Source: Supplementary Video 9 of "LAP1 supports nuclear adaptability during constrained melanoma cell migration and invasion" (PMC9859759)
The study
The authors compare human melanoma cells from primary tumours and metastases, and study how LAP1 relates to nuclear envelope shape, migration through narrow pores and invasion. Human cells make two LAP1 isoforms, LAP1B and the shorter LAP1C, which differ at their amino terminus.

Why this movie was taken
It is part of a fluorescence recovery after photobleaching (FRAP) comparison of the two isoforms. One live nucleus of a WM983B cell (human metastatic melanoma line) is filmed; it has a nuclear envelope bleb. The cell stably co-expresses LAP1B-GFP and LAP1C-mRuby3, but only the LAP1C-mRuby3 channel (magenta) is displayed. According to the methods, five pre-bleach values were taken, then squares of 1.3 × 1.3 µm were bleached at the main nuclear envelope and at the bleb, and fluorescence was measured every second for 200 cycles. The bleached squares are not marked in the frames we checked. Single panel; the printed clock runs from 0 to 199 sec. Scale bar 5 µm.

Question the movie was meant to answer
How does LAP1C fluorescence change over time in the bleached regions of the main nuclear envelope and of the bleb?

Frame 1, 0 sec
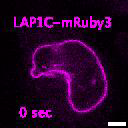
LAP1C is an inner nuclear membrane protein, and here it outlines the envelope of one living melanoma nucleus. It spans the membrane once: its amino-terminal part faces lamins and chromatin, and its luminal domain is known from other work to bind and activate torsin ATPases in the perinuclear space. LAP1C lacks part of LAP1B's amino terminus, so it may be held less firmly by the lamina. FRAP tests this. Bleaching destroys mRuby3 fluorescence irreversibly, so signal returns to a 1.3 µm square mainly when unbleached LAP1C diffuses in along the membrane; tethered molecules slow or limit that return. Comparing the main envelope with the bleb asks whether local lamina structure, often altered in blebs, changes this mobility.

At 0 sec LAP1C forms a continuous rim with little signal in the interior, as expected for a membrane-resident pool. I see no clear bleached gap, so this is probably a pre-bleach state. The nucleus is bent and strongly indented; the broad, doubled signal along its concave side and the short internal streak suggest folded or sloping envelope rather than necessarily more LAP1C per membrane area. The narrow end tapers into a small, roughly 2 µm protrusion, probably the bleb, although the larger, dimmer-rimmed lobe it joins is another candidate.

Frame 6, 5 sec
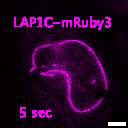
Two patches of envelope lose their LAP1C-mRuby3 fluorescence between 4 and 5 sec. This is the bleach: the protein and membrane are presumably still there, but the fluorophores are dark. The rim stays continuous through 4 sec, then is interrupted along the convex side near the broad end (main envelope) and around most of the small protrusion. This supports reading that protrusion, rather than the larger lobe, as the bleb. The rest of the nucleus keeps its shape, which argues against rupture or retraction.

Signal at the centre of both sites drops to background, so almost no bright LAP1C remains there. The main gap has a dark core of about 2 µm and spans about 3 µm at half loss, and the bleb loses signal over about 2.5 µm, wider than the nominal 1.3 µm square. Spread of the bleaching light is the likelier cause: LAP1B-GFP in the same nucleus (companion movie) shows an equally wide gap that hardly changes over the next 20 seconds, so mobile LAP1C crossing the square is not needed to explain it. The main patch can refill from two long flanks of bright envelope. The bleb has lost most of its own pool, so it must draw LAP1C mainly from the adjoining envelope, and its geometry as well as tethering could affect recovery.

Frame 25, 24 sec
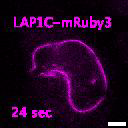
LAP1C is starting to re-enter both bleached sites, so at least part of its pool is mobile within about 20 seconds. In the main envelope the bright ends fade inward and the dark gap narrows from its edges, until by 24 sec a dim, incomplete rim bridges much of it; the core has regained about 14% of its pre-bleach signal, corrected for dimming of the unbleached rim. Filling from the edges fits unbleached LAP1C diffusing laterally along the inner membrane while bleached molecules move out; new synthesis would be too slow and would not favour the edges.

The bleb's outline still looks mostly dark in any single view, but its averaged signal has risen about as much, to roughly 13%. The unbleached stub at its neck loses brightness over the same seconds, as do the edges of the main gap. This is probably exchange of bright LAP1C for bleached molecules, because LAP1B in the same stub (companion movie) keeps its brightness, which rules out a focus shift. LAP1B has barely returned to either site, so LAP1C is clearly the more mobile isoform here. Nothing yet separates LAP1C mobility in the bleb from that in the main envelope.

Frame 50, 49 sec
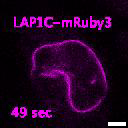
LAP1C keeps seeping into both bleached sites. A faint rim now spans most of the former gap in the main envelope, whose core is back to about 28% of its corrected pre-bleach signal some 44 seconds after the bleach. Freely diffusing membrane proteins in the ER would be expected to cross about 2 µm within seconds. This slower filling suggests that LAP1C is repeatedly held and released, probably by lamins or chromatin, though an immobile fraction could also contribute; in HeLa cells, loss of lamin A/C makes LAP1C more mobile (PMC7773337).

The bleb is not far behind, at about 24%. Its outline is thin and intermittent, almost a complete loop at 32 sec and only parts of it by 49 sec, but the average around it rises steadily, so bright LAP1C is entering and the bleb membrane is still in place. The unbleached envelope next to both sites has meanwhile lost LAP1C signal, about 15–25% beside the main gap relative to more distant rim, and the stub at the bleb's neck stays dimmer. LAP1B shows no such loss. These flanks are therefore giving up bright LAP1C and taking in bleached molecules.

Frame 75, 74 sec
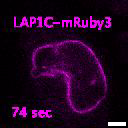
LAP1C is now visible in the bleb as an outline. It is patchy from 53 to 66 sec, but by 70 and 74 sec a dim, nearly complete loop joins the envelope on both sides of the neck. The bleb's averaged signal has reached about 29% of its corrected pre-bleach level, so the loop reflects gradual accumulation rather than a sudden entry. Its inner membrane is evidently still continuous with that of the main nucleus. Bright molecules probably diffuse in through the neck and spread around the rim while bleached ones leave.

In the main envelope, LAP1C now forms a continuous rim across the bleached patch, but its core is only about 38% recovered and clearly dimmer than the distant rim. The main site has begun to pull ahead of the bleb. That modest lag fits a depleted area fed through a single neck, so it need not mean stronger tethering there. Neither site shows a plateau yet, so an immobile fraction cannot be judged.

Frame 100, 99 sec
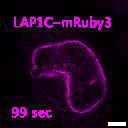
LAP1C has refilled about half of the bleached patch in the main envelope. The rim is continuous there by 99 sec, yet its core has only about 48% of its corrected pre-bleach signal. It looks closer to its immediate flanks than it really is, because those flanks have given up bright LAP1C and the whole envelope has dimmed by about a fifth. LAP1B in the same nucleus does not dim, so this loss is probably imaging bleaching of mRuby3 rather than focus. Recovery is still under way, so the size of any tightly held fraction cannot yet be judged.

The bleb continues to gain LAP1C, to about 39%. Its loop looks clear at 74 and 78 sec, blurred or partial from 82 to 91 sec, mostly traceable at 95 sec and broken again at 99 sec, but these are flickers of a few percent around a rising average and cannot be read as LAP1C leaving. Slow supply through the neck or local retention could each explain why it trails the main site. From about 70 sec the broad lobe's convex side has also begun to shift slowly inward, reaching about 0.3 µm, while the bleb and small lobe stay put.

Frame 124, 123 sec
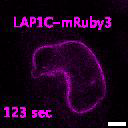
LAP1C recovery is slowing at the main site, where the bleached patch has climbed further, from about 48% to 56% of its corrected pre-bleach signal. The rim is continuous there, but it remains dimmer than the distant envelope. Part of the LAP1C therefore exchanges over a minute or two, while another part either exchanges more slowly or stays in place.

The bleb also gains, from about 39% to 44%. After the broken outline at 99 sec, part of its rim can be traced in most views from 103 sec onward, with a nearly complete loop at 107 and 123 sec and some blurring around 119 sec. The averaged signal does not fall during the blurred views, so these are fluctuations in sharpness. The bleb trails the main patch only modestly, as expected if a narrow neck or some local retention limits exchange. LAP1B in the same nucleus is still close to its bleached level at both sites (about 7%), so what distinguishes the isoforms here is much larger than what distinguishes bleb from main envelope for LAP1C.

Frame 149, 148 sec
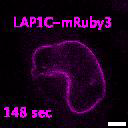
LAP1C recovery in the main envelope levels off below its starting level. The bleached patch stays at about 57% of its corrected pre-bleach signal, little changed since 123 sec, so roughly 40% of the LAP1C there seems to be held for longer than this recording has run. The patch is continuous, but it still marks a dimmer stretch of rim beside the corner where the convex side bends.

LAP1C stays visible in the bleb throughout. Its rim can be traced at least in part in every view from 127 to 144 sec, most completely around 136 to 144 sec when the averaged signal approaches 50%, and at 148 sec its far edge blurs while the part nearest the neck remains. The average is then about 44%, as at 123 sec, and that difference is within the flicker, so the blur is neither a lasting gradient nor a loss. The bleb's continued deficit fits slow exchange through the neck together with bleached LAP1C that stays bound. The broad lobe's convex side has shifted inward by about 0.5 µm since the bleach, and LAP1B outlines the same movement, so it is a movement of the nucleus and not of LAP1C alone.

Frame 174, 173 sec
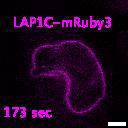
LAP1C is still present around the bleb and may be rising slightly, to about 49% of its corrected pre-bleach signal, but the change is no larger than the flicker. The bleb's rim is traceable at 152 sec, less complete at 156 and 160 sec, then forms a dim loop at 165 and 169 sec and one joining the envelope at 173 sec. The far edge that blurred at 148 sec is visible again, so that blur was not loss of LAP1C. The clearer loop at 173 sec carries no more total signal than its neighbours, so it reflects sharpness rather than new entry.

The main patch stands near 61%. Its raw signal has hardly changed since 148 sec while the rest of the envelope dims, so the small corrected gain is uncertain and the site is close to a plateau. A substantial part of the LAP1C therefore does not exchange within about three minutes at either site. At 173 sec the concave envelope resolves into two parallel lines, which supports folded or sloping membrane there.

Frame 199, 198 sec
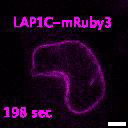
LAP1C ends the recording partly recovered at both sites, somewhat more in the main envelope than in the bleb. The main patch stays at about 60% of its corrected pre-bleach signal and the bleb at about 50%. In both places LAP1C therefore has a mobile pool that exchanges with a half-time near one minute, and a pool of similar order that stays put for at least three minutes. The bleb's rim comes and goes without a clear net gain: its loop is nearly complete at 181 and 194 sec, partial at 190 sec and faint at its far edge again at 198 sec, with no matching change in its averaged signal.

The bleb's modest deficit could come from its single neck, heavy depletion of its own pool, retained bleached LAP1C, or all three. LAP1B in the same nucleus has regained only about 6–7% at the two sites, so in this cell the amino-terminal part that LAP1C lacks probably does most of the holding, in the bleb as well as in the main envelope. This agrees with HeLa cells, where LAP1B is nearly immobile and LAP1C more mobile (PMC7773337).

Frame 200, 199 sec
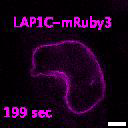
LAP1C distribution does not measurably change in this last second. The bleb's far edge, faint at 198 sec, is traceable again as a dim rim that joins the envelope on both sides of the neck, while its summed signal stays within the usual flicker. The fading one second earlier was therefore not LAP1C leaving, and a one-second reappearance is too quick to count as new recovery.

The final state stands: LAP1C has regained about 60% of its corrected signal in the main envelope and about 50% in the bleb, which remains connected but dimmer. Both sites keep a share of LAP1C that has not exchanged. The small difference between them could come from tethering inside the bleb, its narrow neck or its depleted pool, and one nucleus cannot decide.

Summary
LAP1C moves within the continuous inner nuclear membrane of this melanoma nucleus, but only part of it does so within three minutes. Before the bleach (0–4 sec) it lined both the main envelope and a bleb about 2–2.5 µm across. At 5 sec about 3 µm of the convex main envelope (at half loss) and most of the bleb rim went dark. Unbleached LAP1C then entered the main patch from its edges, while the neighbouring rim and the stub at the bleb's neck lost signal in exchange. Corrected for dimming of the unbleached rim, the main patch regained about 14% by 24 sec, 28% by 49 sec, 48% by 99 sec and 56% by 123 sec, then levelled near 60%. The bleb kept pace at first (13% and 24%), fell modestly behind (29% at 74 sec, 39% at 99 sec) and ended near 50%. Its outline flickers from view to view, but its average rises steadily until about 120–140 sec. LAP1B in the same nucleus (companion movie) regained only about 6–7% at both sites. The LAP1C signal of the whole envelope dimmed by a third while LAP1B did not, so this is probably imaging bleaching of mRuby3.

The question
Largely answered for this nucleus. LAP1C fluorescence falls to background at 5 sec in both regions and recovers gradually in both, with half-times near one minute (about 55 sec in the main envelope, about 65 sec in the bleb), and plateaus near 60% and 50%. The bleb is slightly slower and less complete, which its single neck and depleted pool could explain without tighter tethering. About 40–50% of LAP1C does not exchange within the recording. Compared with LAP1B, LAP1C is far more mobile at both sites, in line with HeLa cells, where LAP1C is more mobile than LAP1B and is retained mainly by lamin A/C (PMC7773337). The percentages come from displayed brightness in a single nucleus, so they are approximate.

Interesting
1. The bleb rim is about as bright in LAP1C as neighbouring envelope at 0 sec, and LAP1B is also bright there, so neither isoform is visibly depleted. In other cells, lamin B1 varies widely between blebs and its loss marks those that have ruptured (PMC12669966). Whether this bleb has kept its lamina is unknown. LAP1B hardly recovers there, which suggests that binding partners persist in it. Moderate confidence in the brightness, low in the meaning. Test: lamin A/C and B1 co-staining, and FRAP after lamin depletion.

2. A short streak inside the broad lobe contains LAP1C from the first seconds, stays clear to about 99 sec, fades by 123–173 sec and partly returns by 198 sec. LAP1B marks it too and dips over the same period, so the streak probably moves relative to the focal plane. It could be an envelope invagination or a fold. Moderate confidence that it is membrane. Test: z-stacks with an ER or outer-membrane marker, or electron microscopy.

3. The convex and concave sides of the broad lobe both shift about 0.6 µm toward the bleb side between about 70 and 199 sec, while the small lobe and bleb stay put. The contour becomes angular beside the bleached main patch. LAP1B shows the same shift. Cytoskeletal forces, light damage or rotation could cause it. Moderate confidence in the movement, low in the cause. Test: unbleached and mock-bleached controls, with actin and microtubule inhibitors and 3D imaging.

